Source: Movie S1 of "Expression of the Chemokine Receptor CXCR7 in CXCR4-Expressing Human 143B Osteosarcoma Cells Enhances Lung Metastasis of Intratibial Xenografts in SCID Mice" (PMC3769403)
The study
The authors use human 143B osteosarcoma cells, which make their own CXCR4, a receptor for the chemokine CXCL12. They add a second CXCL12 receptor, HA-tagged CXCR7, by retrovirus and compare these cells with empty-vector cells in culture and in mice.

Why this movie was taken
It is part of the test of how the cells handle CXCL12. The cells, living on a glass-bottom dish at 37°C, carry LacZ and most likely HA-CXCR7 (143B-LacZ-HA-X7). The caption runs two movies together, so this rests on the text and file order; the other movie shows empty-vector cells. Yellow is CXCL12-Venus, fluorescent CXCL12 given at 30 nM in the medium; cells have no other stated marker. Single panel, confocal; the methods describe z-stacks every 2 min for 22 min, with planes through the cell centres collapsed for measurement. The printed clock runs from 06:00 to 15:00, presumably min:s; its zero point is not stated. No scale bar.

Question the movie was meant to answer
What happens to the CXCL12-Venus signal in these cells over time, if anything?

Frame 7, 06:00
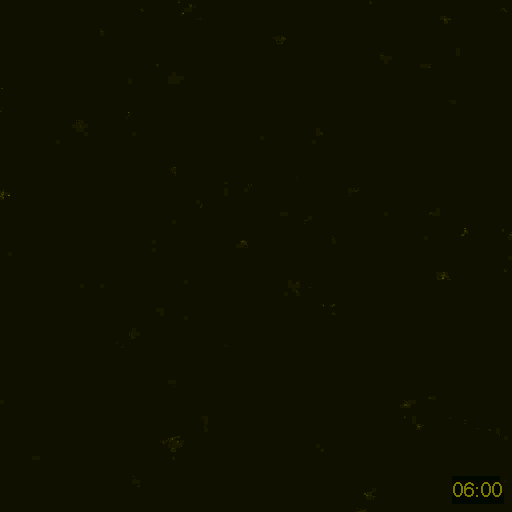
These osteosarcoma cells meet CXCL12 with two receptors: their own CXCR4 and, most likely, the added HA-CXCR7. In other work, CXCR4 signals through Gi proteins to drive migration and survival, and stays down-regulated from the surface after ligand binds. CXCR7 binds CXCL12 about tenfold more tightly, recruits β-arrestin rather than signalling through G proteins, and cycles between the surface and endosomes, so it can carry chemokine inward for degradation while receptor returns for more [PMC2820091]. The experiment asks whether cells with this receptor gather CXCL12-Venus from the medium, and where they put it. At 30 nM, ligand is well above the reported affinity of either receptor, so surface receptor number and trafficking rate probably set the pace.

By 06:00 the cells hold a little ligand where they had held almost none. The field was essentially empty at 00:00 and 01:00, and from about 03:00 CXCL12-Venus has been collecting at recurring places. It is still sparse: faint specks and small clusters, with no rim tracing a plasma membrane and no filled cell bodies. The brighter clusters could be early endosomes or ligand-bound receptor at the surface; without a membrane or endosome marker I can't separate these, and a weak rim would fall below the display floor. Because the clock's zero isn't tied to ligand addition, the slow start could be mixing, early uptake below detection, or both.

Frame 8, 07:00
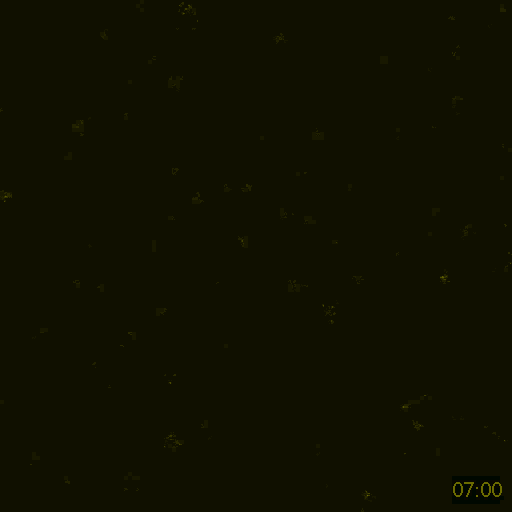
The cells are clearly gathering CXCL12: the CXCL12-Venus signal summed over the field rises by about a third in this minute, and more places now hold a definite cluster. Most of the gain comes from faint and middling sites, while the brightest ones, including the large lower-left cluster, are flat or slightly weaker. One site near the middle of the field goes from about three specks to a loose group of a dozen or so. Some other sites lose specks, so a change at any single faint site means less than the total.

Most of the brighter clusters stay in place, which argues against ligand drifting freely in the medium and fits chemokine held on or in adherent cells. Growth as small clusters without a membrane rim is what I'd expect if receptor-bound ligand collects in clathrin-coated pits and early endosomes, which in other cells takes about a minute or a few. CXCR7 is the likely carrier, but CXCR4 could contribute, and ligand binding at the cell surface could look the same at this resolution.

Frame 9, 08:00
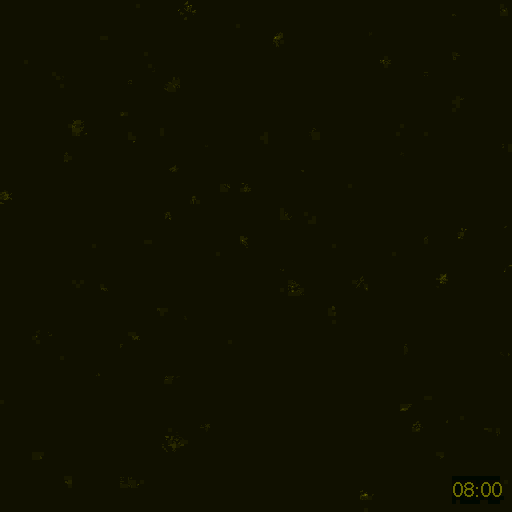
The cells keep adding CXCL12 across the field: total CXCL12-Venus rises by about a fifth, well beyond the scatter of single sites. The cluster just below the centre gains most among the established sites, the large lower-left cluster gains a little, and many barely detectable sites become small clusters. The loose group near the middle that grew at 07:00 loses about a third of its signal but still holds more than at 06:00.

Many of the same sites have carried ligand at all three times, while the fine specks inside them rearrange almost completely each minute. Small endosomes moving within a cell would do that, but so would noise in a weak signal, so I would read each cluster as a whole and not its specks. No membrane rim has appeared, so a large, stable surface pool isn't detectable; a faint one could still lie below the display floor. Internalisation itself, and CXCR7's share of it, remain unproven.

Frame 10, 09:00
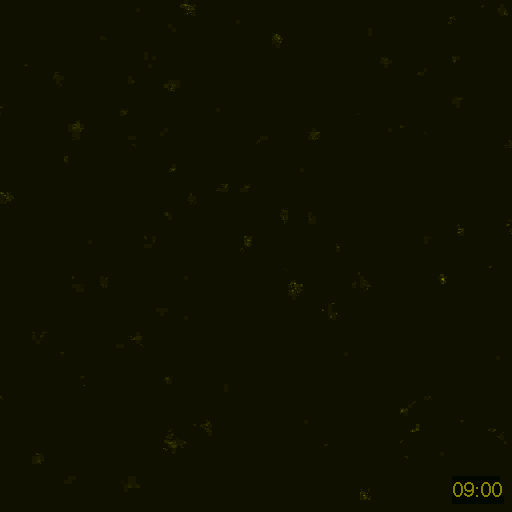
The cells are loading CXCL12 faster than they lose it, with total CXCL12-Venus again up by about a fifth, mostly at sites that already held some. The cluster just below the centre gains by about half, its neighbour above and to the left nearly doubles, and the small site beside the large lower-left cluster triples. The large cluster itself gains by about a quarter, and the loose group below and right of the central cluster fills in again. A few weak sites fade. The central site has now gained over two successive intervals, which flicker explains less well.

Repeated gain at fixed sites would fit receptors cycling ligand into a local endosomal pool. The unevenness may reflect differing receptor levels among retrovirally transduced cells, though focus could contribute. The signal may understate total uptake: Venus dims in acidic compartments, so ligand reaching late endosomes or lysosomes could disappear from view. There is still no membrane rim, and the ligand can't be assigned to CXCR7 rather than CXCR4.

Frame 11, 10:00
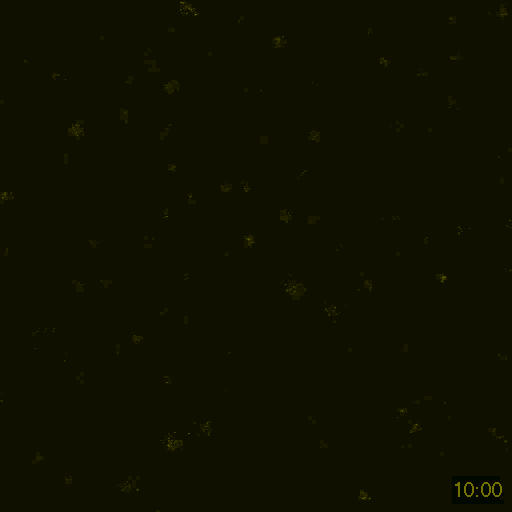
The cells are still accumulating CXCL12, with total CXCL12-Venus up by about a sixth, and the gain is shared between weaker and established sites. Up and to the left of centre, a few sites that held scattered specks have filled into compact clusters. The bright cluster just above and left of the centre gains by more than a third, and the large lower-left cluster by about a fifth. The cluster just below the centre spreads over a wider area without clearly gaining signal. Other sites are flat or weaker, including one toward the right edge that loses about half.

Broadening could mean that ligand is entering at more places on a cell, or that loaded endosomes are dispersing; a small focus shift could do the same. Without a cell outline or scale, I can't tell whether a cluster is a whole cell or one compartment within it, although their wide, separate spacing suggests no more than one per cell. Steady gain without saturation would fit receptors recycling for more ligand, as CXCR7 does elsewhere [PMC2820091], but continuing first-round binding would look the same.

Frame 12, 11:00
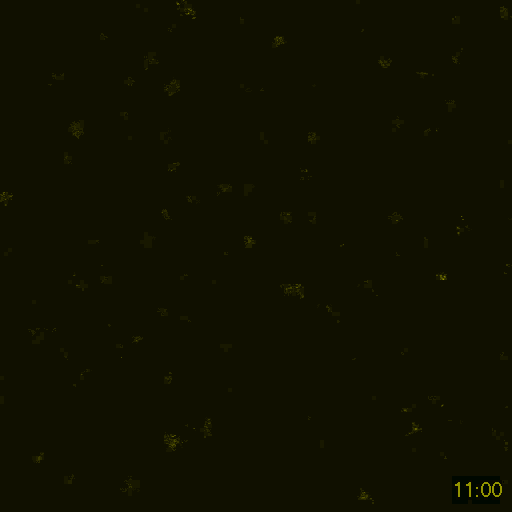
The cells continue to take on CXCL12, with total CXCL12-Venus up by nearly a fifth and gains scattered among strong, middling and weak sites. To the right of centre, a site that held only two or three specks now has a compact cluster, and a few weak sites in the upper part of the field fill in too. The large lower-left cluster gains by about a quarter and the compact bright site further right by about a third. The neighbour just below and right of the central cluster loses over a third of its signal, and one above centre fades.

The central cluster remains as spread out as it was a minute earlier, now as a broad band of specks, so its ligand has not yet gathered in one place.

More sites becoming detectable would fit cells with fewer receptors, or slower trafficking, crossing the detection limit later. Recurrence at fixed places still favours cell-associated ligand. Individual losses could reflect focus, noise or Venus dimming in acidifying endosomes; none is evidence of degradation.

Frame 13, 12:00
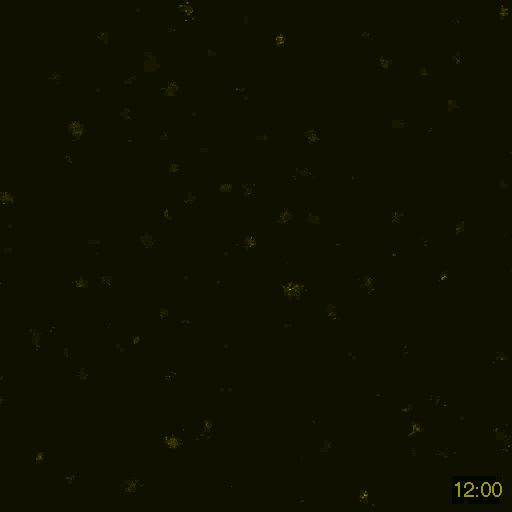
The cells still take in CXCL12 faster than they lose it, with total CXCL12-Venus up by about a tenth. The cluster just below the centre gains by more than 40%, with a bright spot now surrounded by weaker specks, and a faint site to its right more than doubles. A few speckled sites left of centre also become compact clusters, while two weak sites in the upper field fade. The neighbour below and right of the central cluster regains much of what it lost at 11:00, so that dip was probably noise or focus, not ligand leaving the cell.

A bright core would fit ligand-loaded endosomes gathering near the cell centre, as receptor cargo does in other cells, but one frame of a small bright spot can't establish that. The compact bright site at right does not share the gain: it shrinks and loses about a third of its signal. Ligand there may have reached an acidic compartment where Venus dims, or the object may have moved partly out of focus; one interval can't separate these.

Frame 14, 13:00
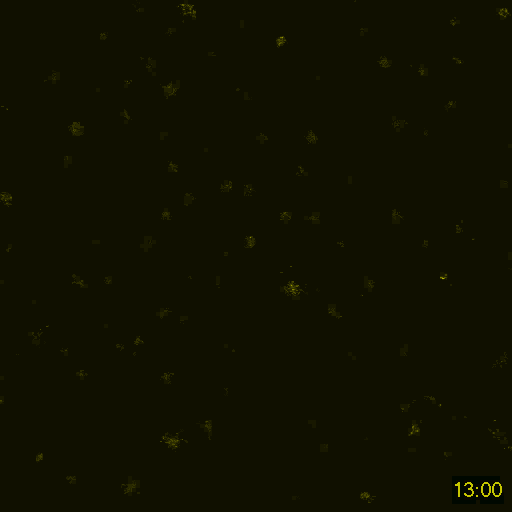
The cells make their largest one-minute gain in CXCL12 so far, with total CXCL12-Venus up by nearly a fifth, and they keep concentrating it at the same places. The cluster just below the centre gains by about a quarter and draws closer together, with several bright specks packed in its middle instead of one. That contraction while signal rises fits loaded endosomes gathering, or the cell itself rounding, better than a simple brightening would, because brightening alone should make a cluster look wider. Above the large lower-left cluster, a site with a few specks fills into a compact group. Some weak upper-field sites fade, and the bright site at right regains part of what it lost at 12:00.

The medium between clusters stays dark although 30 nM ligand amounts to roughly 18 molecules per cubic micrometre, so free ligand lies below the display floor. If it is still near that dose, the clusters hold ligand well above the bath concentration, as receptor capture and endosomal packing would do. Ligand aggregates stuck to cells could also look concentrated, so neither internalisation nor CXCR7's share is settled.

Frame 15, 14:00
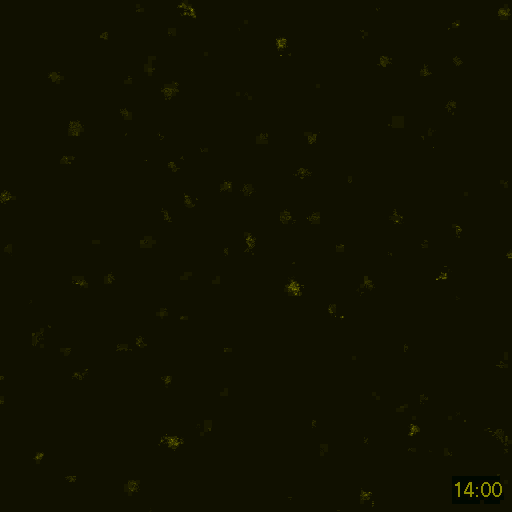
The cells add CXCL12 more slowly over this minute, with total CXCL12-Venus up by about 7%, and sites of middling strength contribute the largest part. The strongest sites gain too: the cluster just below the centre rises by nearly a fifth and tightens further, and the large lower-left cluster rises by almost a fifth. The faintest sites show little net gain. The weak site just up and right of the large lower-left cluster loses nearly half its signal, and a short arc of specks in the lower right has broken up. Pieces of that strip had shown over several earlier minutes, so it could be ligand along a cell edge or thin process, though nothing marks the membrane.

Tighter packing would fit early endosomes carrying receptor and ligand toward a shared sorting or recycling region, as happens with internalised receptors in other cells. It could also be a focus change or a cell rounding up. The unequal loading would fit differing receptor levels, but receptor level isn't shown here.

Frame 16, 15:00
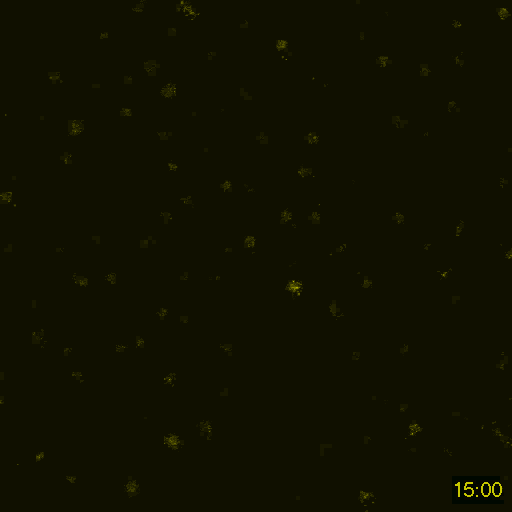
The cells go on gaining CXCL12, with total CXCL12-Venus up by about 9% and the largest increase at the site that already held the most. The cluster just below the centre rises by more than a fifth and is now at its tightest and brightest, and the large lower-left cluster rises slightly. The weak site up and right of that one has regained its signal, so its loss at 14:00 was probably noise or focus, not ligand leaving. Some sites toward the right edge are flat or weaker; the compact one there drops by about 40%.

The central site pulling ahead fits a cell with more receptor or faster trafficking, and its tightening over several minutes fits ligand gathering in one region of the cell, but one site is thin support.

Over the nine minutes, total signal has risen about fourfold in a nearly straight line, at fixed places, with no visible membrane rim and no plateau. Filling a fixed surface pool at this dose should slow down, so a steady rate fits receptors bringing in ligand repeatedly, with CXCR7 the probable main carrier. The empty-vector cells' movie, with almost no lasting signal, supports that. Degradation isn't shown.

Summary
The 143B cells meet CXCL12 with their own CXCR4 and, most likely, added HA-CXCR7. In other work, CXCR4 signals through Gi proteins and stays down-regulated after ligand, with little chemokine degraded. CXCR7 instead cycles between surface and endosomes and delivers chemokine for degradation without saturating at up to 25 nM [PMC2820091]. Here the field is almost empty at 00:00 to 02:00. By 06:00 the cells show sparse, faint CXCL12-Venus clusters, and from then to 15:00 total signal rises about fourfold, up in every minute and nearly in a straight line. Established clusters strengthen and many weak sites become compact clusters. The one just below centre becomes strongest, and both it and the large lower-left cluster contract as they brighten. This fits steady receptor-driven loading of endosomes, though no compartment is marked.

The printed clock also brightens, but it is not a gauge of display gain: it follows the brightest value in each frame and dims at 07:00, 10:00 and 14:00 while total signal rises. Light below the display floor is lost, so the exact fold change is uncertain. At this resolution a thin or weak membrane rim could be missed, and the fine specks inside clusters change too much each minute to be followed as endosomes.

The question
CXCL12-Venus signal increases in these cells, from almost nothing at the clock's start to scattered clusters at 06:00 and many denser ones at the same places by 15:00, with no plateau. The companion movie, captioned as very weak uptake by empty-vector cells, has under 2% as much signal at 15:00 and its late specks do not recur at fixed places. If settings and cell density were alike, which isn't stated, most of the accumulation depends on the added HA-CXCR7, and CXCR4 alone gathers little visible ligand. Internalisation is likely but unproven without a membrane marker or surface stripping. The movie shows no degradation, and Venus dimming in acidic compartments could hide it. The clock steps one minute while the methods give two, so the absolute rate is uncertain.

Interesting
1. Sites load unequally: from 06:00 to 15:00 the cluster below centre gains about sevenfold and the large lower-left one about 2.6-fold. Cells may differ in CXCR7 level or trafficking rate. Confidence in the difference is moderate, in its cause low. Stain surface HA and relate it to each cell's uptake; block CXCR4 with AMD3100, bearing in mind that it can also act on CXCR7 [PMC4329193].

2. A few clusters shift steadily. One in the upper left moves down and slightly left by about its own width between 06:00 and 15:00, while one near the centre moves right between 08:00 and 12:00 and then holds. The field as a whole hardly drifts and the directions differ, so cells may be moving or endosomes relocating. Confidence is moderate that they move, low on which. Track nuclei and membrane with and without CXCL12.

3. A few sites end weaker while most gain. The compact site at right peaks at 11:00, loses a third at 12:00, partly recovers by 14:00 and drops about 40% at 15:00; one in the lower right declines by more than 40% after 09:00. Ligand may have reached acidic compartments, or an aggregate may have dispersed or left focus. Confidence is low. Repeat with a pH-insensitive label and LysoTracker; bafilomycin alone would mislead, because it also slows CXCR7 recycling [PMC2820091].

